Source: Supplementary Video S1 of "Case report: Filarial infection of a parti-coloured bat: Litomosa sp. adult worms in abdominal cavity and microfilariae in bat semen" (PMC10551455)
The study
The authors examine one wild adult male parti-coloured bat (Vespertilio murinus), brought to a wildlife rescue centre in Brno with a broken wing. While it was under isoflurane anaesthesia for surgery, they collected semen by electroejaculation to obtain baseline data on semen quality.

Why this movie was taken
It is video from the computer-assisted sperm analysis (SCA-CASA) of that sample. The fresh ejaculate was diluted 1:10 in DMEM-F12 pre-warmed to 37°C and viewed immediately in a pre-warmed 2 µl Leja counting chamber, with a 10x Ph 1 (phase-contrast) objective and a Basler camera. No stain or fluorescent marker is described; the image is greyscale, with bright objects on a dark background. There is one panel, with black bars at the sides. No clock or scale bar is printed, and frame interval, playback speed and pixel size are not stated.

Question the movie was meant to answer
What kinds of objects are present in the fresh semen sample, and which of them move, and how?

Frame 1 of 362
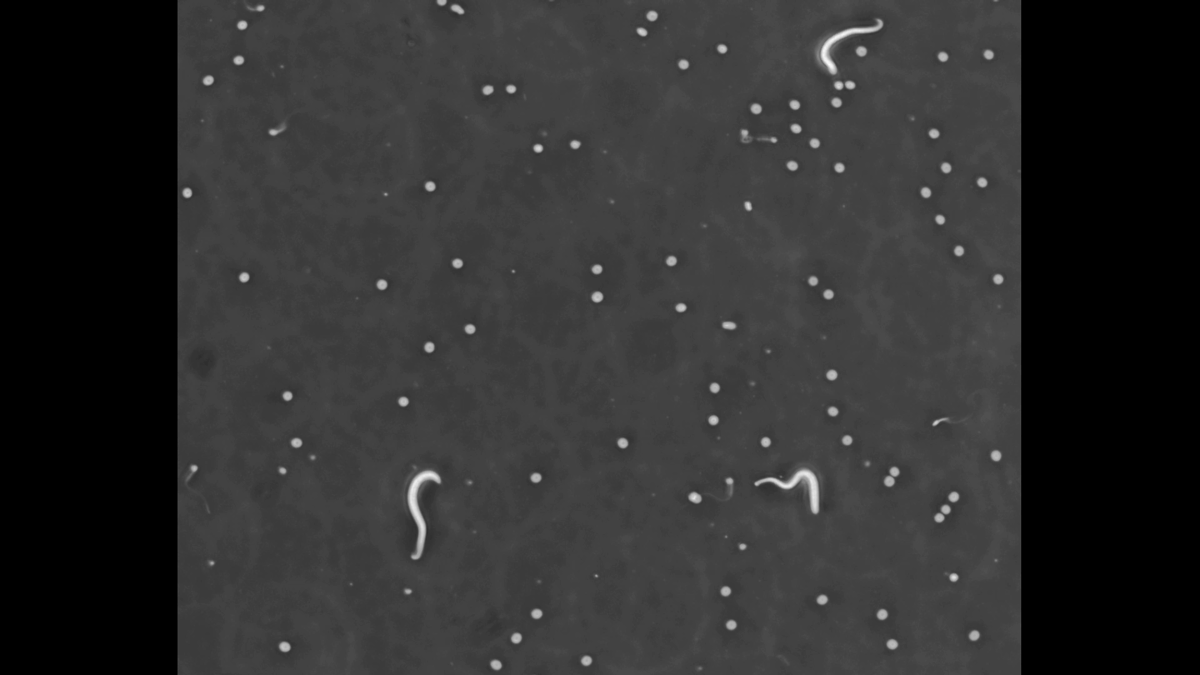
This ejaculate is a mixture of independent cells and organisms, and the movie will test which of them move and by what mechanism. The bat's spermatozoa are the expected component: each has a compact head, a mitochondria-packed midpiece and a thin flagellum. In mammalian sperm generally, axonemal dyneins drive bending waves along that tail, and ejaculation into a warm medium normally sustains the beating. Only a few sperm can be recognised here, some with a bent midpiece and a faint trailing tail.

Far more numerous are uniform round cells without tails. They are probably erythrocytes, since some appear narrow and elongated, as discs would when tilted on edge. Blood could have entered through tissue injury or during electroejaculation. Such cells cannot swim and should move only by drift or when pushed.

The surprise is three smooth, tapering, worm-like bodies, each far thicker than a sperm tail and roughly ten round-cell diameters long. Their form suggests larval nematodes, possibly microfilariae, which circulate in the blood of hosts with filarial infection. Nematodes bend by contracting longitudinal muscles against a pressurised body cavity. All three are curved, one into several bends, which fits active undulation, but a single frame cannot show whether they or the sperm are alive and moving.

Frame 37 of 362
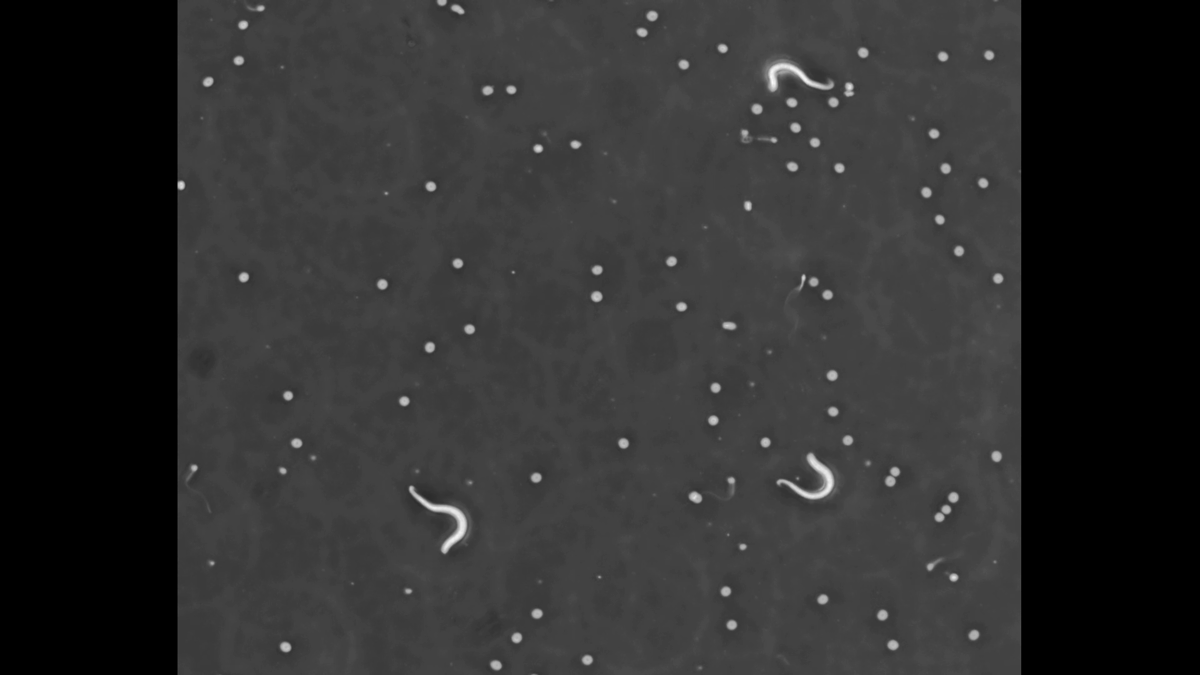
The worms are alive: all three repeatedly coil, straighten and reverse their curvature. The lower-left one curls an end into a tight loop, stretches nearly straight, then folds into an S and a hook. In nematodes, such bends come from alternating contraction of dorsal and ventral muscle. Here the thrashing brings little net progress. Only the upper worm clearly shifts, by under a body length, jostling nearby round cells. Microfilariae in wet blood mounts thrash similarly, though movement cannot identify the species.

Some sperm swim progressively, head first. One follows a smooth arc more than two worm lengths long at fairly steady speed, probably because its flagellar beat is asymmetric. A second leaves past a round cell, which shifts as if bumped, and a third enters. Other sperm stay put, so motility is mixed; they may be dead, immotile or stuck to the glass.

Most round cells hold position, ruling out strong bulk flow and supporting passive cells, probably erythrocytes.

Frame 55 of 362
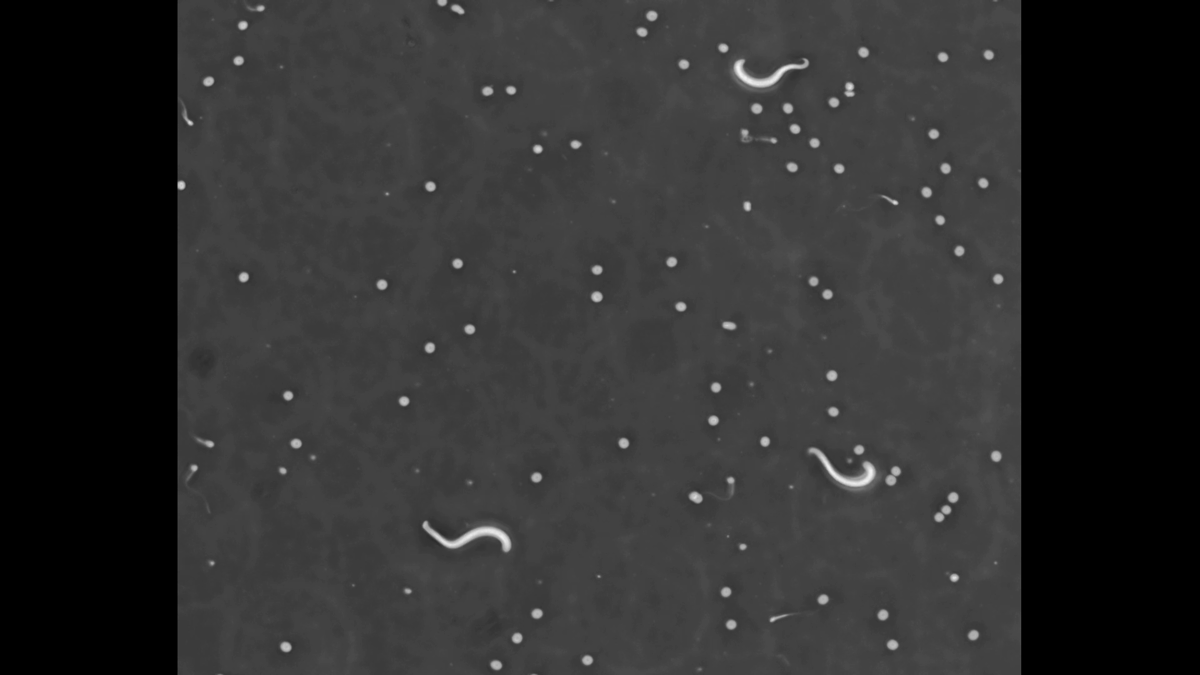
The worms now turn some of their thrashing into slow travel. The lower-right worm flips repeatedly between a cup and an arch, as alternating dorsal and ventral contraction would produce, and advances by under half a body length, nudging a round cell. The upper worm also straightens briefly before bending again. All three shift with the thicker end leading and the tapered end trailing, so the blunt end is probably the head, as in microfilariae.

Sperm are much faster over the same interval. One curves over roughly a worm length, while another covers more, passing a round cell that barely moves. Two more enter at the left edge. Their heads lead and thin tails trail, so flagellar propulsion remains effective.

The non-progressive sperm near the centre keeps the same tail curve, favouring an immotile cell over one stuck by its head but still beating. Round cells away from swimmers stay put.

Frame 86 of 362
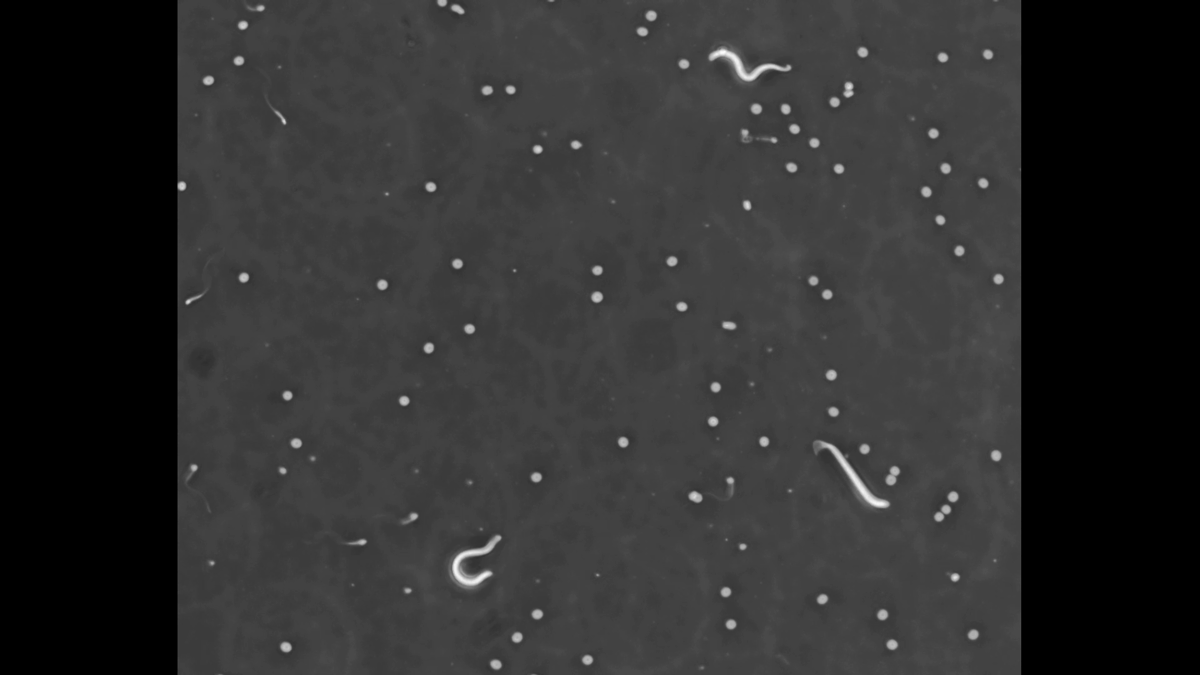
The sperm sustain vigorous progressive swimming, covering far more ground than the worms. A sperm from the left side travels about two worm lengths toward the lower-left worm, bending steadily to its own left, and another enters behind it on a straighter course. The first sperm's head and midpiece tilt alternately to either side of its path, as expected when the head recoils against each flagellar bend. A sperm near the left edge curves back toward that edge in the opposite sense, so swimming curvature differs between cells. Two others leave the field, and the round cells they pass stay almost in place.

The lower-left worm reverses its curvature and ends in a C, while the lower-right one goes from arch to hook to nearly straight. All three worms advance only about a sixth to a third of a body length, blunt end first, and the lower-left one gains the most. Their large bends probably slip in thin medium, where there is little to push against. The non-progressive sperm again keep their tail shapes, strengthening the case that they are immotile.

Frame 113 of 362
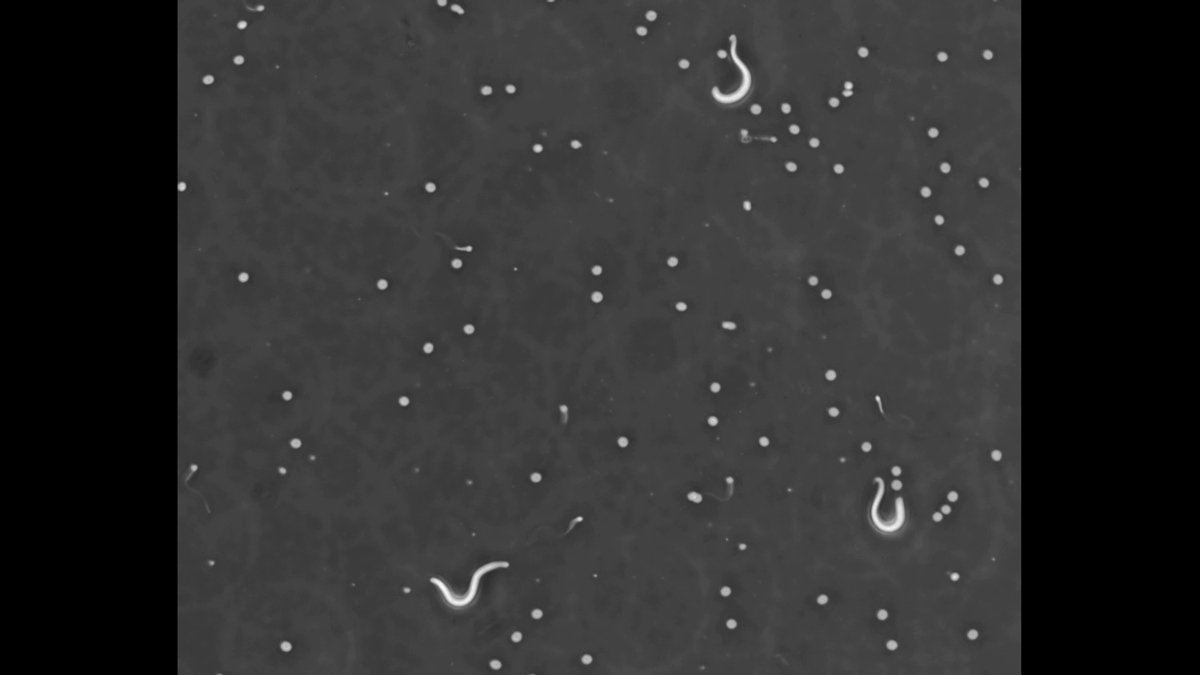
Swimming sperm keep their speed and course while passing close to thrashing worms, so over this interval the parasites do not visibly trap or stop them. One sperm runs along the looped lower-left worm and continues for about two worm lengths in total. A second, ahead of it, keeps bending away on its own arc and passes a round cell that stays put. The sperm from the upper left also covers about two worm lengths. Another enters from the right, close to where the arcing sperm of the opening frames left and on a matching curve, so it is probably the same cell coming back. It turns through roughly a quarter circle, in the opposite sense to the second sperm. No shared current could steer neighbours in opposite senses.

The lower-right worm repeats its cup shape about every six frames, so one full dorsal-ventral cycle is very short. It advances about a third of a body length, blunt end first, or under a tenth per cycle; its head strikes two touching round cells and leaves them separated. The lower-left worm straightens twice between tight folds but, like the upper worm, gains only about a fifth. Muscle power is therefore ample, but poorly converted into travel. The non-progressive sperm near the centre and left edge remain unchanged.

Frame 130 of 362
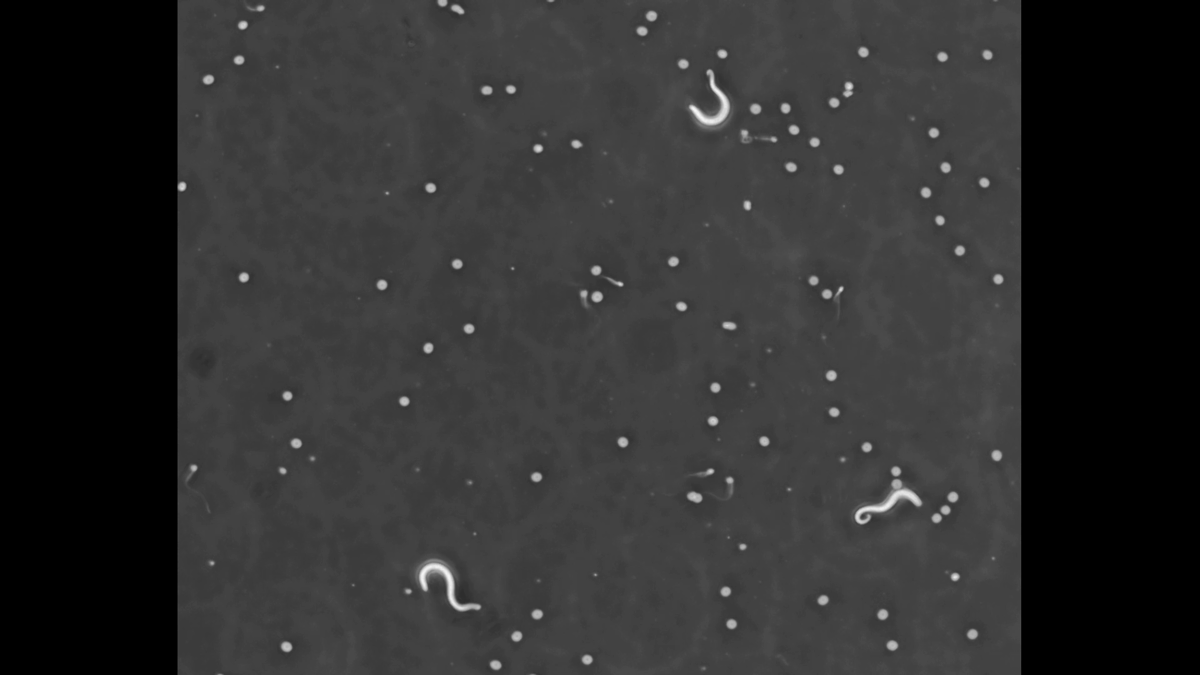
Four sperm swim progressively at once, each at its own pace and on its own heading, as independent flagellar motors would. The fastest covers about one and a half worm lengths and slips through the gap between two stationary round cells; the others cover a little over one. A second sperm approaches the lower cell of that pair from below. The sperm on the right bends from one diagonal to the other, extending its curved course. Another pulls up beside the non-progressive sperm near the centre, whose tail keeps its shape. Both share the same medium, so that sperm's immobility probably reflects its own state rather than local conditions.

The upper worm, almost stationary in the last interval, now advances about a third of a body length, blunt end first, so its travel is intermittent. The lower-left worm flips repeatedly between cup and arch with only a slight shift. The lower-right worm stretches toward a trio of round cells, then buckles back into bends, with little net gain.

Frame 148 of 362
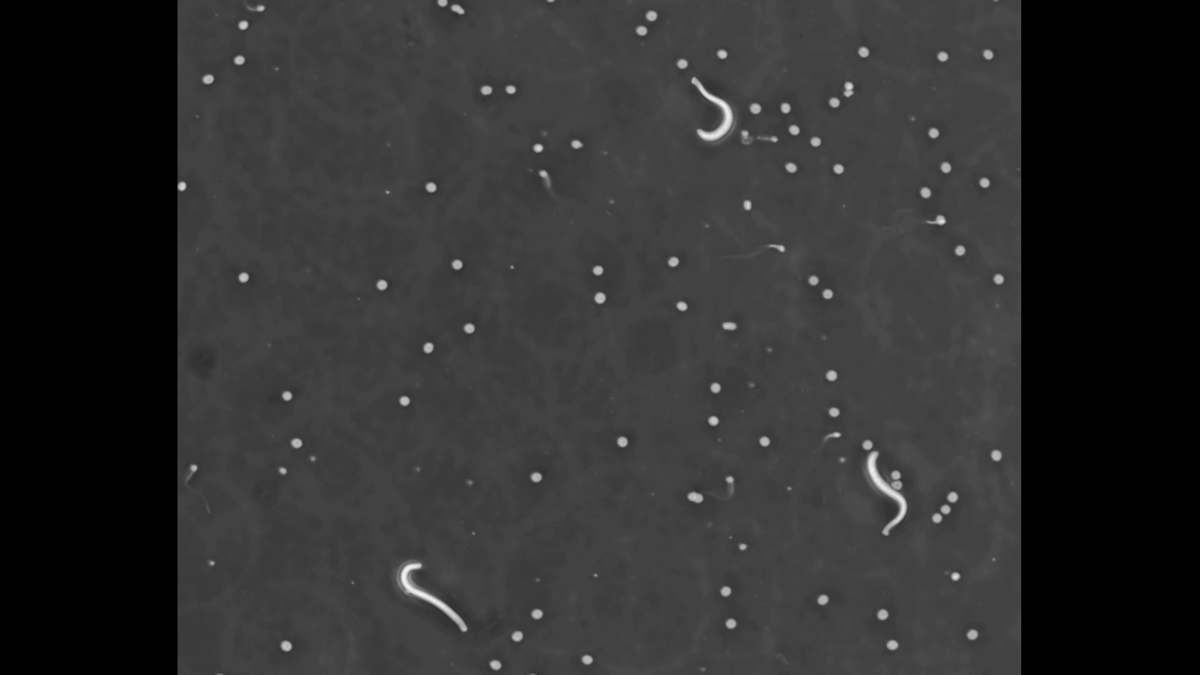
The sperm keep up steady flagellar propulsion, and contact with round cells does not stop them. Two from the central pair of round cells separate: one swims right for more than one and a half worm lengths, brushing past another round cell that stays put, while the other heads up and left at a slower pace. The right-hand sperm swings from upward to rightward as it reaches a round cell, again fitting a curved path set by its own asymmetric beat. The fourth only passed the non-progressive sperm; it skirts a round cell, levels out briefly and continues. The non-progressive sperm's tail is still unchanged.

The lower-right worm folds into a hairpin, then unbends with its blunt end toward a different group of round cells. Such folding probably lets it reorient without travelling far. Its front overlaps two round cells that barely shift, so they may lie at slightly different depths. The other two worms also flip between bends and near-straight postures, with little net progress.

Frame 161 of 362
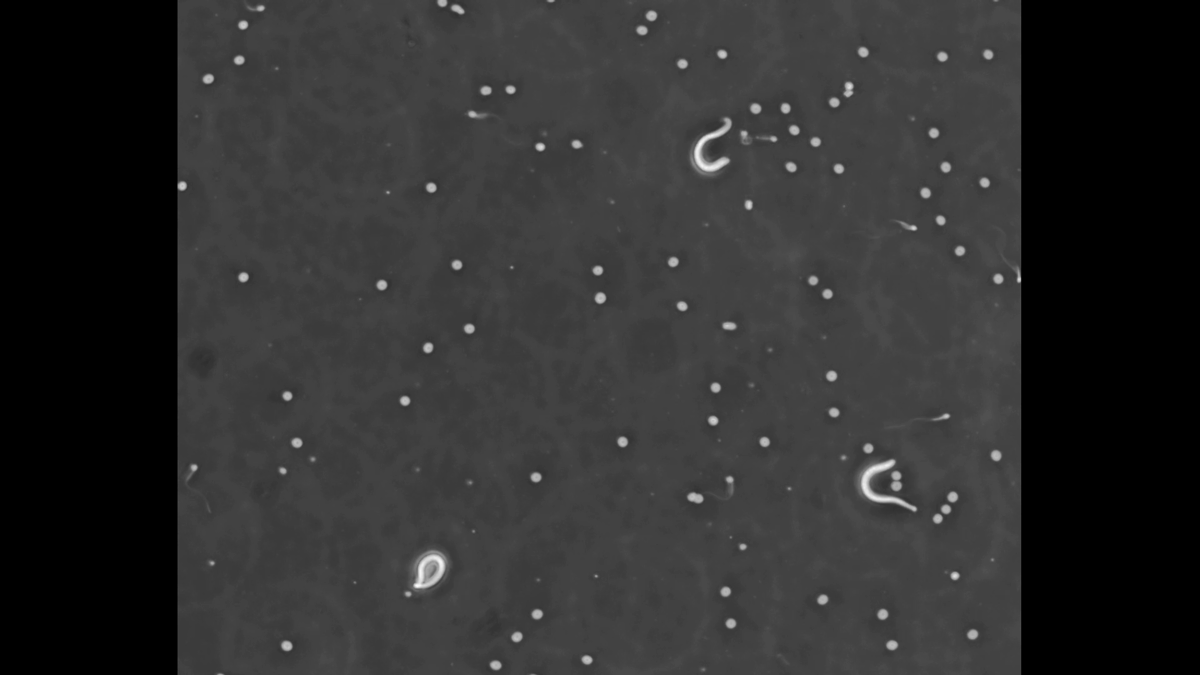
The worms keep contracting hard along either side of the body, and the pattern changes quickly. The lower-left worm passes from a hook through an S with opposed curves, then a C and a V, to an almost closed teardrop with its ends nearly meeting. An S needs dorsal and ventral muscle active in different regions; the loop probably reflects contraction along one side for most of the length. At this scale, back-and-forth bends largely cancel, which may explain why this worm and the lower-right one gain little ground. The lower-right worm ends curled around the two round cells it overlapped earlier, still without displacing them. The upper worm advances about a quarter of a body length, blunt end first.

Four sperm swim on, covering roughly 0.9 to 1.2 worm lengths. The right-hand one keeps turning in the same sense, now downward to the field's edge, as a lasting asymmetry in how it swims predicts. The non-progressive sperm remain unchanged.

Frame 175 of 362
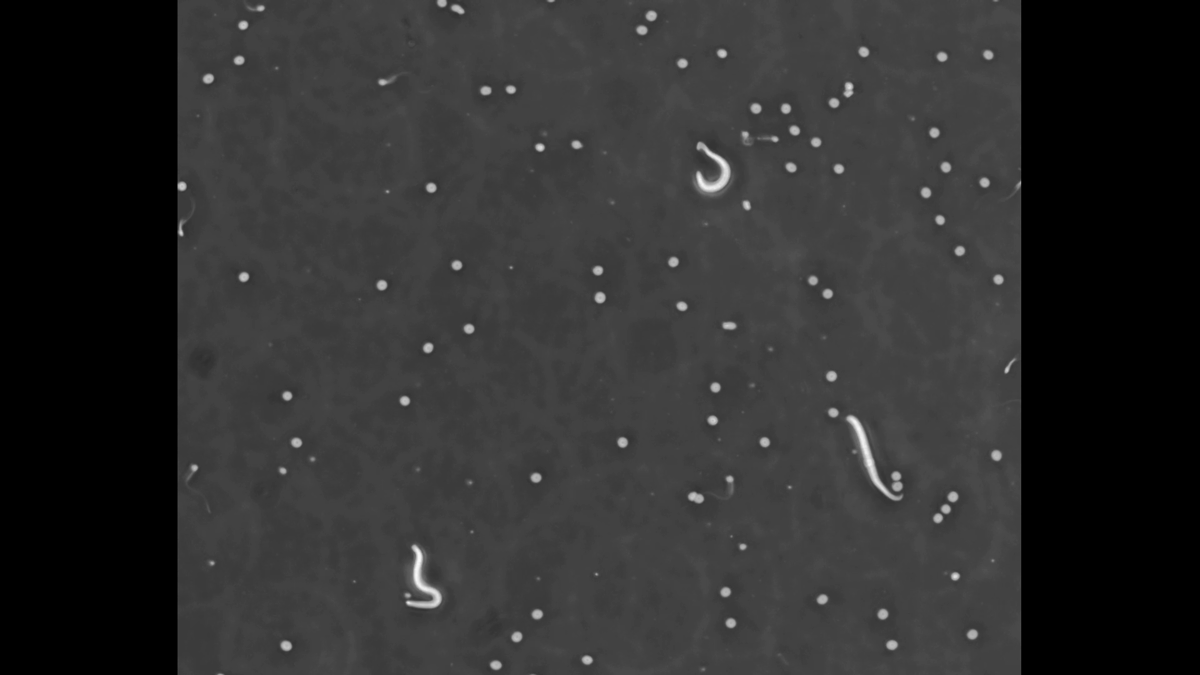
The lower-right worm now turns its reorientation into travel. It swings between S, hook and C shapes, then stretches nearly straight, advancing about a fifth of a body length blunt end first, away from the pair of round cells it had curled around. Another round cell lies inside its bends, shifts only slightly, and ends up overlapped by the straightened body. This again suggests that worm and cell are at different depths, with room to slide past. The upper worm flips its curvature repeatedly and gains about a quarter. The lower-left worm opens from its loop through a V into opposed bends and one tight terminal curl, but goes nowhere, so strong contraction alone does not guarantee progress.

Three sperm reach the right edge. One of them meets a round cell, tilts upward and continues; contact or its own beat could have turned it. The curving sperm leaves the field for only a few frames: a sperm comes back in just below its exit point, on the line its circle predicts, so it is probably the same cell orbiting. The upper-left sperm covers a little under one worm length along its own arc. Another enters at the left edge on a course like that of the earlier edge-turning sperm and may also be circling. The non-progressive sperm keep their tail shapes.

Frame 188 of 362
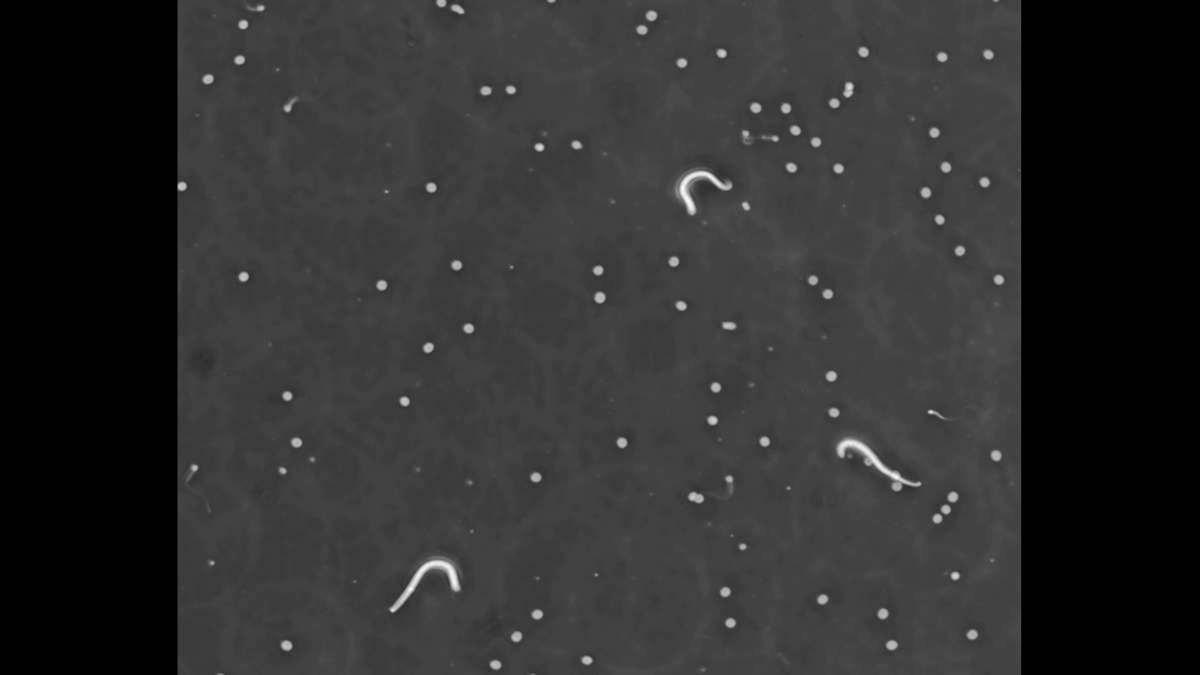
The worms' body-wall muscles keep up the same vigour, but again only part of the work becomes travel. The upper worm opens from a hook, passes through an S and an almost closed ring, then flips into an arch, gaining only about a sixth of a body length, blunt end first. The lower-right worm pauses its advance: it folds into a hairpin, unfolds into serial bends and lashes its tapered tail fast enough to smear. The round pair beside that tail barely shifts, even where the body overlaps it, again fitting different depths. The lower-left worm goes from a tight fold through S shapes to an arch and stays in place.

The sperm from the right swims a little under one worm length, its path levelling as its midpiece tilts alternately. The upper-left sperm covers a similar distance and turns down the far side of its arc. It is the same cell that swam past the lower-left worm and the central pair of round cells, so it has been turning in one sense, opposite to the right-hand sperm, all along. Two sperm at the edges leave. The non-progressive sperm keep their tail shapes.

